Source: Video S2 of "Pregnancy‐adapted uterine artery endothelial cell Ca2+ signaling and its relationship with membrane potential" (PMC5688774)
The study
The authors culture uterine artery endothelial cells from pregnant and nonpregnant ewes as near-confluent monolayers, stimulate them with ATP, and record intracellular calcium and membrane potential together.

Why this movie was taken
It shows a whole field of cells, pooled from four nonpregnant ewes, during the sustained phase after 100 µM ATP. Cells carry the calcium dye Fura-2 (and the voltage dye DIBAC4(3), not shown here). Each frame is a pseudocoloured 340/380 nm ratio image (display range 0 to 2); warm colours to white are taken to mean higher calcium. 20x objective; ratio images were acquired every 2 s. The stated clip time is 408 to 598 s; whether this is counted from ATP addition or from the recording start is not stated. Single panel, no scale bar or printed clock.

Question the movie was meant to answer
Where and when does calcium change across the field, and how do changes in neighbouring cells relate to each other?

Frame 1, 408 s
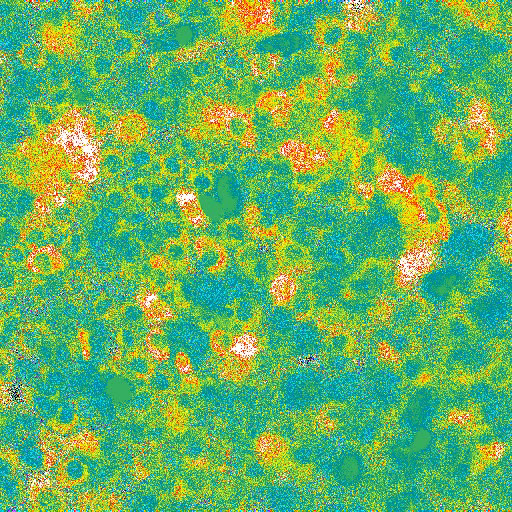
Uterine artery endothelial cells line the vessel that feeds the uterus, and they turn signals such as ATP into calcium rises that drive nitric oxide and prostacyclin production, relaxing the underlying muscle. In these cells, earlier work shows ATP acting through P2Y receptors, Gq and phospholipase C to make IP3, which empties the ER. Later calcium bursts depend on continued IP3 receptor release together with calcium entry, and on Cx43 gap junctions linking neighbours. Pregnancy strengthens that coupling, so cells from nonpregnant ewes would be expected to burst less often and less in step. The movie probes this in the sustained phase, when any repeated rises and their spread would show.

Here the monolayer is uneven: most cells have low to moderate Fura-2 ratios, while scattered single cells and a few adjoining groups are high. Many cells show a low-ratio disc, probably the nucleus, ringed by higher-ratio cytoplasm; this could reflect ER-rich perinuclear calcium or dye behaving differently in the nucleus. The flat, noise-free patches are probably dye-saturated cells, so their ratio is not readable calcium. One frame cannot tell bursting cells from steadily elevated ones, nor whether high neighbours are coupled.

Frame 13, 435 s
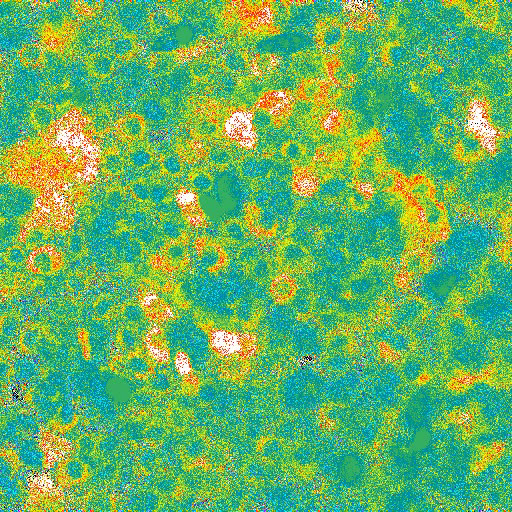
Individual cells are now firing repeated, brief calcium bursts on top of their sustained response to ATP. One cell in the upper centre bursts near 417 s, falls back to its perinuclear ring, then bursts again at 435 s. Another, below the large dye-saturated patch, peaks near 422 s and is back to a ring by 431 s. Both low-ratio discs fill in during bursts, so calcium probably spreads into the nucleus and the Fura-2 there can report it. This argues against the disc being solely a dye artefact.

Neighbours are only partly in step. Two cells at either end of the right-hand group are high together at 408 and 426 s, while an adjoining pair in the lower centre peaks one after the other, at 408 and 413 s. This could be gap-junction coupling or coincidence. Many cells stay low, and one beside the saturated patch stays high, suggesting sustained elevation. IP3 receptor release with refilling by calcium entry probably drives the bursts.

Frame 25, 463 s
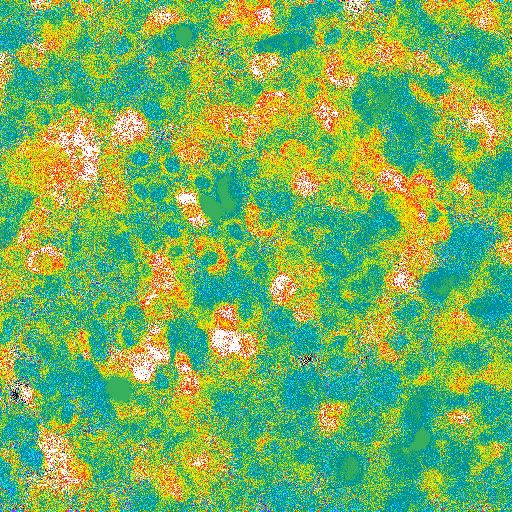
The bursts now look rhythmic: several endothelial cells fire about every 18 s, but out of phase with one another. The upper-centre cell, which burst near 417 and 435 s, fires again at 454 s and is back to its perinuclear ring by 463 s. The lower end of the right-hand group peaks at 440 and 458 s, and a ringed cell beside the left group, whose upper part stays high, at 445 and 463 s. This spacing probably reflects IP3 receptor release, then SERCA uptake and receptor recovery, with calcium entry replacing what is lost. More cells are also joining: about twice as many burst per update by 454 to 463 s as before 445 s.

Neighbours sometimes fire in sequence. On the side of the saturated patch facing the right-hand group, the cell touching the patch fills at 454 s, a band next to it rises at 458 s, and the ringed cell beyond peaks at 463 s. That suggests local spread through gap junctions or released ATP, but the ringed cell also peaked at 426 and 445 s without a preceding burst in the touching cell. Its own rhythm could therefore explain the timing, and no wave crosses the field.

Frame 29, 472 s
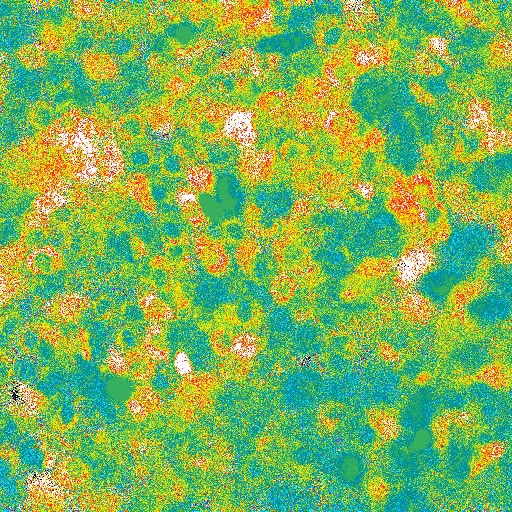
The burst rhythm holds for another cycle: the upper-centre cell fires again at 472 s, 18 s after its last burst, with its low-ratio disc filled once more. Its regularity suggests an intrinsic cycle of IP3 receptor release and recovery, sustained by continuing P2Y receptor signalling. The ringed cell beside the left group and the lower-centre pair fall within one or two steps of about 4.5 s, so clearance by SERCA pumps and plasma-membrane extrusion is probably fast. The ratio only updates at about that step here, so the period is approximate.

Where the saturated patch faces the left group, a strip with a persistently high spot is already raised at 463 s. The crescent-marked cell at its lower end, the one that burst at 422 s, fills at 468 s as the strip brightens, and is subsiding by 472 s, when a low disc at the strip's upper end rises for the first time in the clip. This order fits local gap-junction or ATP signalling, but independent rhythms remain possible. A right-hand cell also peaks at 472 s, far from these, and still no wave crosses the field.

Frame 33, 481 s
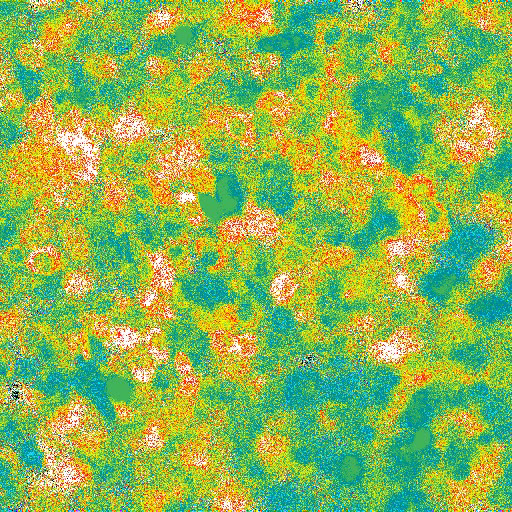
Calcium now rises in cells that had been quiet since the start, over much of the monolayer. The area with a high Fura-2 ratio (above about 1.3) grows from about a tenth at 440 s to more than a quarter at 481 s. A few very low cells barely change, so this is more than drift in the measurement. Cells join at scattered sites rather than along a front, perhaps because calcium entry or ATP signalling slowly increases.

Beside the dye-saturated patch, recruitment runs outward. The cell that rose at the strip's upper end at 472 s is followed at 477 s by its outer neighbour, and by 481 s a formerly low disc beyond is rising while the first cell falls. One cell per update suits IP3 or calcium crossing gap junctions, though released ATP or staggered rhythms could give the same order. Just below the patch, a ringed cell and its neighbour fill together at 481 s. The strip's bright spot stays high throughout, a sustained response rather than a burst.

Elsewhere bursts remain local. The lower-centre pair peaks at 477 s and is falling by 481 s, when a distant lower-right cell fires. The upper-centre cell returns to its ring.

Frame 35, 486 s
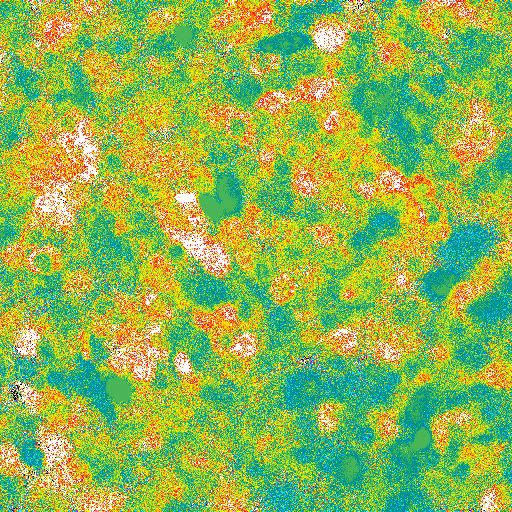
The outward spread seen at 481 s loses force: the first cells beyond the patch are dimming at 486 s, the low disc farther out rises only moderately, and no continuous front of newly active cells forms. The ringed cell and neighbour below the patch also fall together. Limited IP3 or calcium passing through gap junctions, or receptors still refractory, could stop such a spread, but staggered rhythms remain possible.

The crescent-marked cell and most of the strip now rise within the same update, as they did at 468 s, about 18 s earlier. Gap-junction coupling could align their IP3 receptor cycles, though two cells with the same period would look alike. A low-ratio disc beside them stays low, so any recruitment is selective.

The upper-centre cell tracked earlier remains a perinuclear ring 14 s after its last burst, while its upper neighbour is raised. In the upper field a cell that had stayed low since 408 s fires abruptly, one more of the quiet cells now being recruited.

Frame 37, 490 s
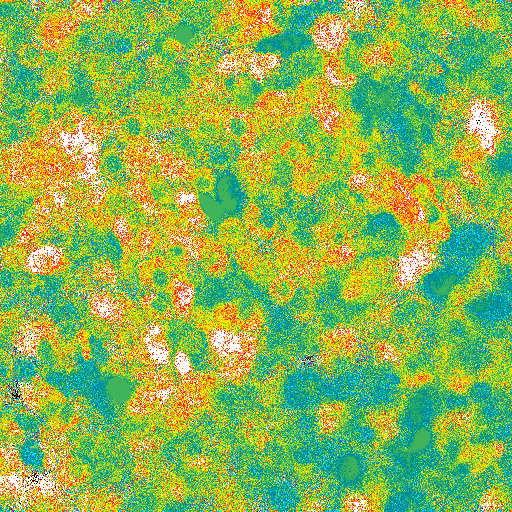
Calcium activity turns over between neighbours: cells that were high at 486 s recover while others beside them fire. The crescent-marked cell and strip next to the saturated patch fall together within one update, leaving a reduced bright spot at the strip's upper end. Fast SERCA uptake and extrusion probably end the burst, and the shared fall, like the shared rise, fits coupling without proving it.

In the left group, the lowest cell drops as the ringed cell below it fills. The lowest cell bursts on its own cycle, unlike the group's upper part, and the same order was visible from 431 to 440, 449 to 458 and 468 to 477 s, so the two keep nearly opposite phases. In the upper field, an elevated cell subsides slowly while two cells beside it fill. In the lower centre, high Fura-2 ratio shifts into an adjacent low disc, either calcium reaching the same cell's nucleus or a neighbour firing.

The lower end of the right-hand group also fires, 18 s after its last burst. Such scattered alternation probably reflects out-of-phase IP3 receptor cycles with only local coupling; no coordinated wave forms.

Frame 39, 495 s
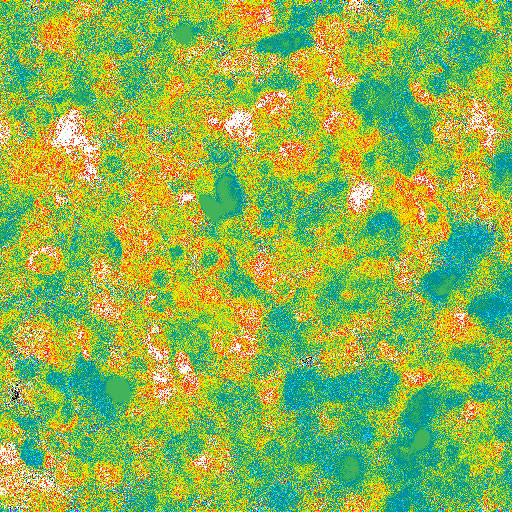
Many of the cells that were bursting are recovering within a single update, while a different set takes over. The ringed cell below the left group has cleared its centre and is a perinuclear ring again, the lower end of the right-hand group has dropped sharply, and the upper-centre pair dims. Fast SERCA uptake and extrusion probably end these bursts before IP3 receptors recover.

The ringed cell just above the large saturated patch now fires, filling its low-ratio disc. Its upper neighbour, already raised along one edge at 490 s, fills too, and a third cell nearby brightens. This clustering fits local gap-junction or ATP signalling, but staggered rhythms could also produce it. Left of the right-hand group, a high spot expands into a compact burst, perhaps local release recruiting IP3 receptors across one cell.

The upper part of the left group stays high, so sustained elevation coexists with bursting. New bursts are scattered and no front crosses the monolayer, consistent with weak, local coupling.

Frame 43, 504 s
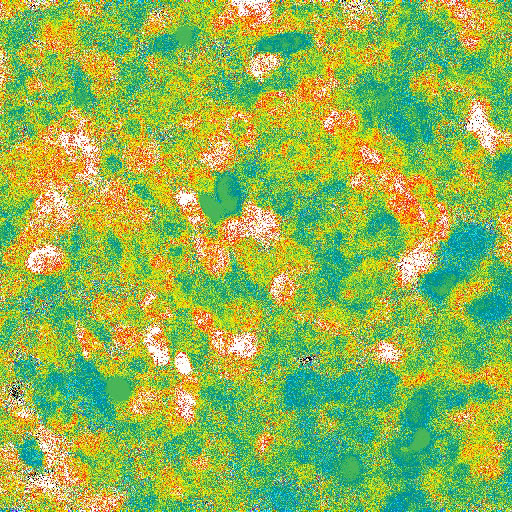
Calcium across the monolayer reaches its highest level of the clip so far: at 500 s nearly a third of the field has a high Fura-2 ratio, about three times the share at 408 s. Many of the cells that were quiet at first now sit at a raised level between bursts, with no front separating them from the rest.

On top of this, bursts move around the dye-saturated patch. At 500 s the strip lights up just as the crescent-marked cell at its lower end floods its low-ratio disc, repeating their shared bursts of 468 and 486 s. By 504 s both are fading, while the ringed cell and its neighbour at the patch's lower outer edge fire together again, as at 481 s. The two pairs therefore alternate, which could reflect tight coupling within each pair or matched rhythms.

In the left group, the lowest cell rises at 500 s and the ringed cell below fills at 504 s, keeping their earlier order although the interval is only about 14 s. Distant cells also fire together at 504 s: the lower end of the right-hand group, an upper-right cell and the lower-centre pair. With no cells active in sequence between them, coincidence is likelier than spread.

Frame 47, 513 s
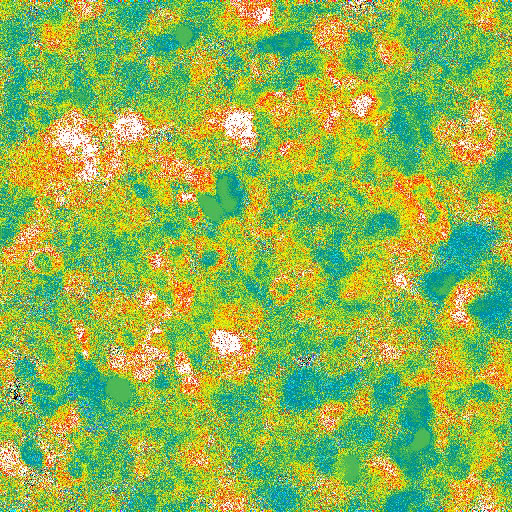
Bursts that were under way at 504 s now wind down while other cells take over, and recovery is slower in some cells than a single update. The ringed cell below the left group is partly cleared at 509 s and a clean perinuclear ring by 513 s, and the lower end of the right-hand group also fades over two updates. Pump and extrusion rates, or how long IP3 receptors stay open, probably differ between cells.

Two ringed cells, one beside the left group's upper part and one above the dye-saturated patch, fill their low-ratio discs together at 513 s. They are well separated, so coincidence is likely. Each keeps its own rhythm: the first also fired at 463, 481 and 500 s, the second at 472 and 495 s. The first borders cells that stay high without pause, yet it still rises and falls, so a high neighbour does not hold it up.

Local sequences continue. An upper-field cell peaks at 509 s with a crescent below it, and a compact burst follows nearby at 513 s. In the lower-centre pair, the second cell peaks about 9 s after the first. Weak gap-junction or ATP coupling fits, as do offset rhythms.

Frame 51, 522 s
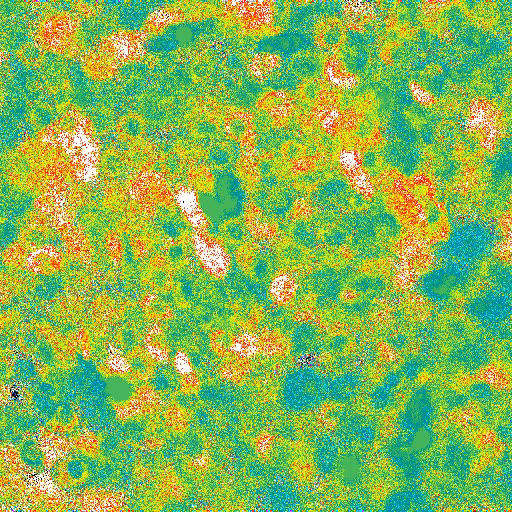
Two endothelial cells beside the dye-saturated patch, the strip and the crescent-marked cell, fire in the same update at 522 s, as they did at 468, 486 and 500 s. The crescent cell floods its low-ratio disc, and the strip's bright spot expands along its length. This repeated pairing, kept although the intervals vary from 14 to about 22 s, strengthens the case for tight gap-junction coupling between them. Each had a neighbour active at 518 s, a round cell beside the crescent cell and a cell above the strip, which recover as the pair fires. A low disc between the round and crescent cells stays low, so any spread is selective.

The two separated cells that filled at 513 s dim at 518 s and are perinuclear rings by 522 s. The one above the patch had fired at 495 s, keeping the roughly 18 s cycle. Below the left group, the lowest cell peaks at 518 s, but the ringed cell raises mainly its rim, so that sequence is not obligatory.

Distant cells also fire, including the ringed cell beyond the patch, in mid-field, without a connecting wave.

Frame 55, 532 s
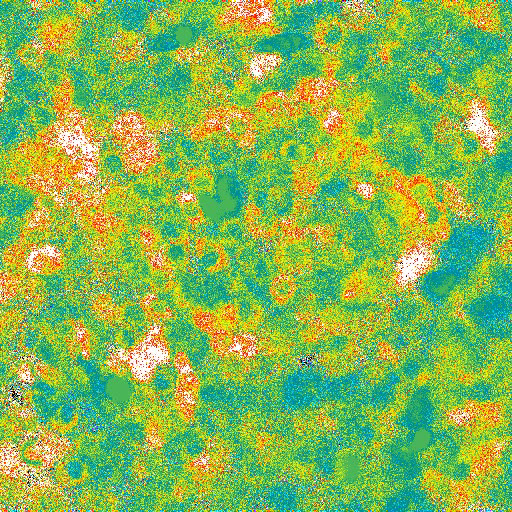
The two ringed cells that fired together at 513 s now part company, which supports coincidence rather than coupling between them. The one beside the left group floods its low-ratio disc again at 532 s, about 18 s after its last burst, while the one above the dye-saturated patch stays a perinuclear ring. Each now has a more local partner: the first fills in the same update as the cell just below it, and a low disc beside the second fills although the second does not. Gap junctions could recruit the lower cell, but one update cannot show which fired first.

The strip and crescent-marked cell fall together by 527 s, a second shared decline that fits coupling or matched rhythms. The crescent cell is a ring again by 532 s. The strip's bright spot shrinks, but its core stays high as it has since 408 s, so a sustained local elevation underlies the strip's bursts.

Elsewhere, the lower-centre pair brightens at 527 s and fades as a lower-left cluster and the lower end of the right-hand group peak, with no wave linking them.

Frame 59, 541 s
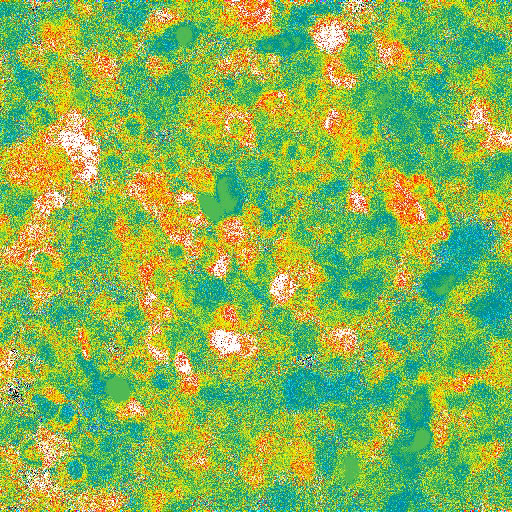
Calcium activity gathers again around the dye-saturated patch, probably as IP3 receptors recover and neighbours help trigger one another. At 536 s, cells on its lower-left side rise, including one whose low-ratio disc partly fills and is low again by 541 s. At 541 s the ringed cell below the patch bursts together with the broad cell along the strip's outer side. The crescent-marked cell brightens in its cytoplasmic arm while its disc is only starting to fill, and the strip's body is just beginning to rise. Release may therefore start in the ER-rich arm before calcium reaches the nucleus. The order fits short-range spread through gap junctions or released ATP, but matched rhythms could produce it too.

The neighbouring pair beside the left group drops together at 536 s, supporting coupling more than their shared burst alone did. The ringed cell above the patch and its upper neighbour fill at 536 s and are rings by 541 s; the former's interval is 23 s this time, longer than its usual 18 s.

The ringed cell beyond the patch also fires at 541 s, about 19 s after its last burst, as does a distant upper-field cell; no wave connects them.

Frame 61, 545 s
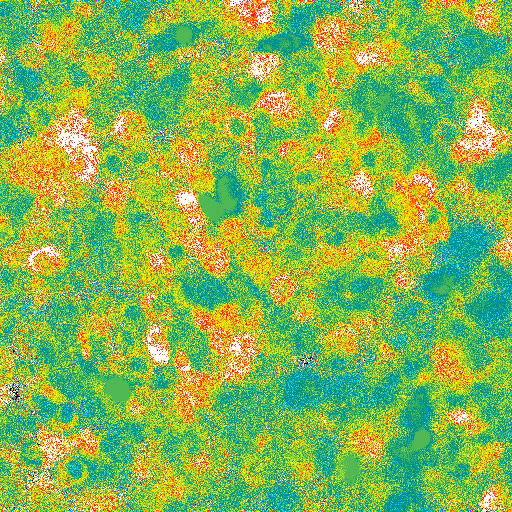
The strip and crescent-marked cell now burst together beside the dye-saturated patch, about 23 s after their last shared burst. The strip lights along its length and the crescent cell's disc fills, after its arm brightened at 541 s, while the broad cell on the strip's outer side and the ringed cell below the patch subside. These neighbours fired one update earlier, so calcium or IP3 entering through gap junctions could have helped trigger the pair, though the pair's own cycle would also explain it.

In the left group, the lowest cell falls as the ringed cell below it fires, the order seen around 490 and 504 s. Its strongest rise is an arc on the side facing that neighbour, while its low-ratio disc fills only partly. Entry through gap junctions could start release there, though uneven ER or a phase-shifted rhythm could produce the same pattern. In the lower centre, high Fura-2 ratio again shifts from one cell to the adjacent one.

Near the right edge, a low area between two high spots fills, perhaps by local recruitment. The ringed cell beyond the patch is recovering, and still no wave crosses the field.

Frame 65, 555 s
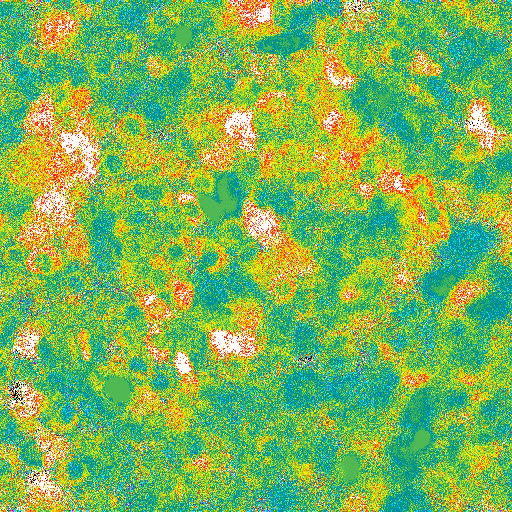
The local burst cycles continue, with activity shifting to the opposite side of the dye-saturated patch. As the strip falls at 550 s, a cell beyond the patch's outer edge brightens, next to the ringed cell that flooded at 541 s and has since recovered. At 555 s the cell touching the patch bursts strongly, with the band between them raised. This inward order could reflect gap-junction or ATP spread. However, the touching cell has fired every 23 to 28 s, at 454, 481, 504 and 527 s, so its own slower cycle also accounts for it.

The ringed cell above the patch floods its low-ratio disc at 555 s, 18 s after its burst at 536 s. Its cycle has mostly been 18 s with occasional gaps of 23 s, perhaps when its ER refills or its IP3 receptors recover a little later.

In the left group, the lowest cell fires at 555 s as the ringed cell below finishes recovering, so their alternation persists. The lower end of the right-hand group peaks at 550 s, about 18 s after its last burst, with no wave linking these sites.

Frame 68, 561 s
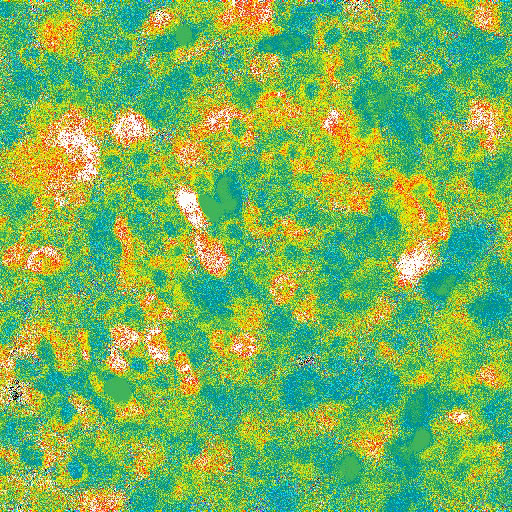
Calcium activity returns to the strip and crescent-marked cell, which flood together at 561 s, about 16 s after their last shared burst. They have now shared every burst since 468 s, at 486, 500, 522, 545 and 561 s, despite intervals of 14 to 23 s. Two independent clocks would hardly keep step through such changes, so Cx43 coupling or a common input probably aligns their IP3 receptor cycles.

Across the monolayer the raised level is subsiding: the area with a high Fura-2 ratio has fallen from nearly a third at 500 s to about a seventh, and many recruited cells are close to their early level again. Bursting outlasts this decline.

On the patch's opposite side, the cell that burst at 555 s fades by 559 s as the ringed cell beyond it fills, and that cell is also dimming by 561 s. This sequence runs outward, opposite to the order at 550 to 555 s, so no fixed pacemaker is evident. In the left group, the lowest cell falls before the ringed cell below partly fills. Distant cells also fire at 561 s, including the ringed cell beside the left group and the lower end of the right-hand group, without a connecting wave.

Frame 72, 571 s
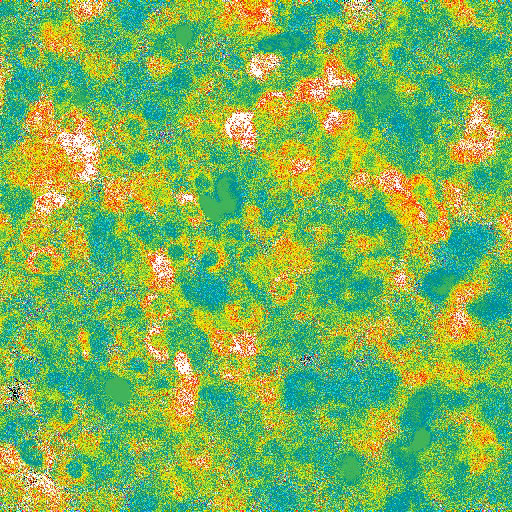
Calcium bursts now turn over around the ringed cell above the dye-saturated patch. Its upper neighbour fills by 566 s; by 571 s that neighbour is back to an arc, while the ringed cell floods its low-ratio disc and two cells on the neighbour's far side fire. Activity on both sides could mean IP3 or calcium passing through gap junctions, or released ATP, but the ringed cell last flooded at 555 s, so its own cycle could also account for this.

The strip and crescent-marked cell separate in recovery: the crescent cell is mostly a ring by 566 s, while the strip shrinks to its bright spot only by 571 s. Coupling may therefore align when they start without equalising SERCA uptake or extrusion. Beside them, probably the round cell seen before their 522 s burst now fires afterwards, arguing against a fixed leader.

In the right-hand group, the lower end falls as upper parts rise. No field-wide wave forms.

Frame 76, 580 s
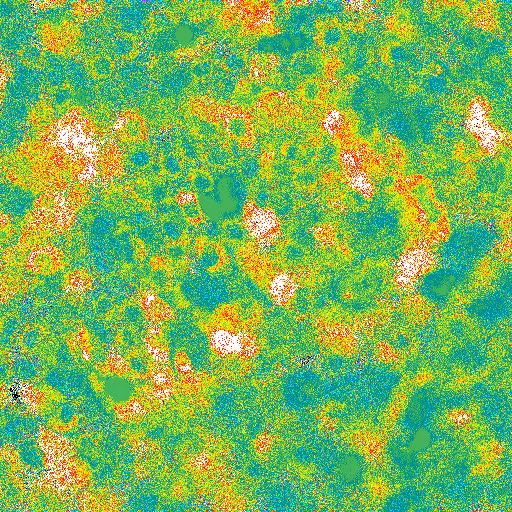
Calcium activity concentrates on the far side of the dye-saturated patch. The ringed cell beyond it begins filling by 575 s and is flooded at 580 s, when the cell touching the patch bursts abruptly. The ringed cell last filled at 559 s, so its IP3 receptor cycle is about 21 s this time, while the touching cell fires 25 s after its burst at 555 s. They coincide now as they did at 481 and 504 s, but follow one another or fire alone in other cycles, which fits separate periods that sometimes align better than a fixed relay. Weak spread through gap junctions or ATP is still possible.

The strip and crescent-marked cell have not repeated their shared burst by 580 s, about 19 s after the last: the strip's bright spot does not expand, and the crescent cell's disc stays low. Their joint rhythm may be late or faltering.

In the left group, the lowest cell falls as the ringed cell below fills at 575 s, then clears by 580 s. This recurring order modestly favours coupling. The right-hand group's lower end fires at 580 s, about 19 s after its last burst, while the ringed cell above the patch recovers. Separate local bursts still form no field-wide wave.

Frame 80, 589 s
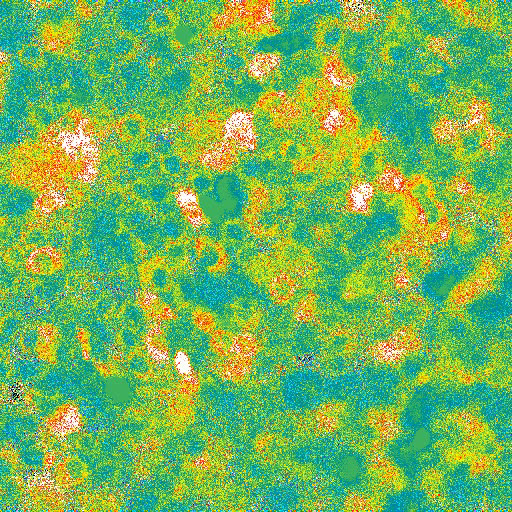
The cells above the dye-saturated patch repeat an order seen one cycle earlier, at 566 and 571 s. The ringed cell's upper neighbour rises by 584 s, then recedes to an arc as the ringed cell floods at 589 s and cells on the neighbour's far side fire. This is weak evidence for coupling, because the neighbour has been rising about every 9 to 14 s through the clip, at many phases of the ringed cell's cycle. Two independent rhythms would produce such repeats now and then.

Coupling elsewhere is looser than before. The strip extends from its bright spot at 584 s and fires along its length by 589 s, about 28 s after its last burst, while the crescent-marked cell's disc is still low. For the first time since 468 s the strip fires without the crescent cell in the same update, so their link is conditional, perhaps on ER refilling or receptor recovery.

On the patch's far side, the pair drops together by 584 s. In the left group, the lowest cell peaks then, but the ringed cell below raises mainly its rim. Bursting persists as scattered, local activity without a field-wide wave.

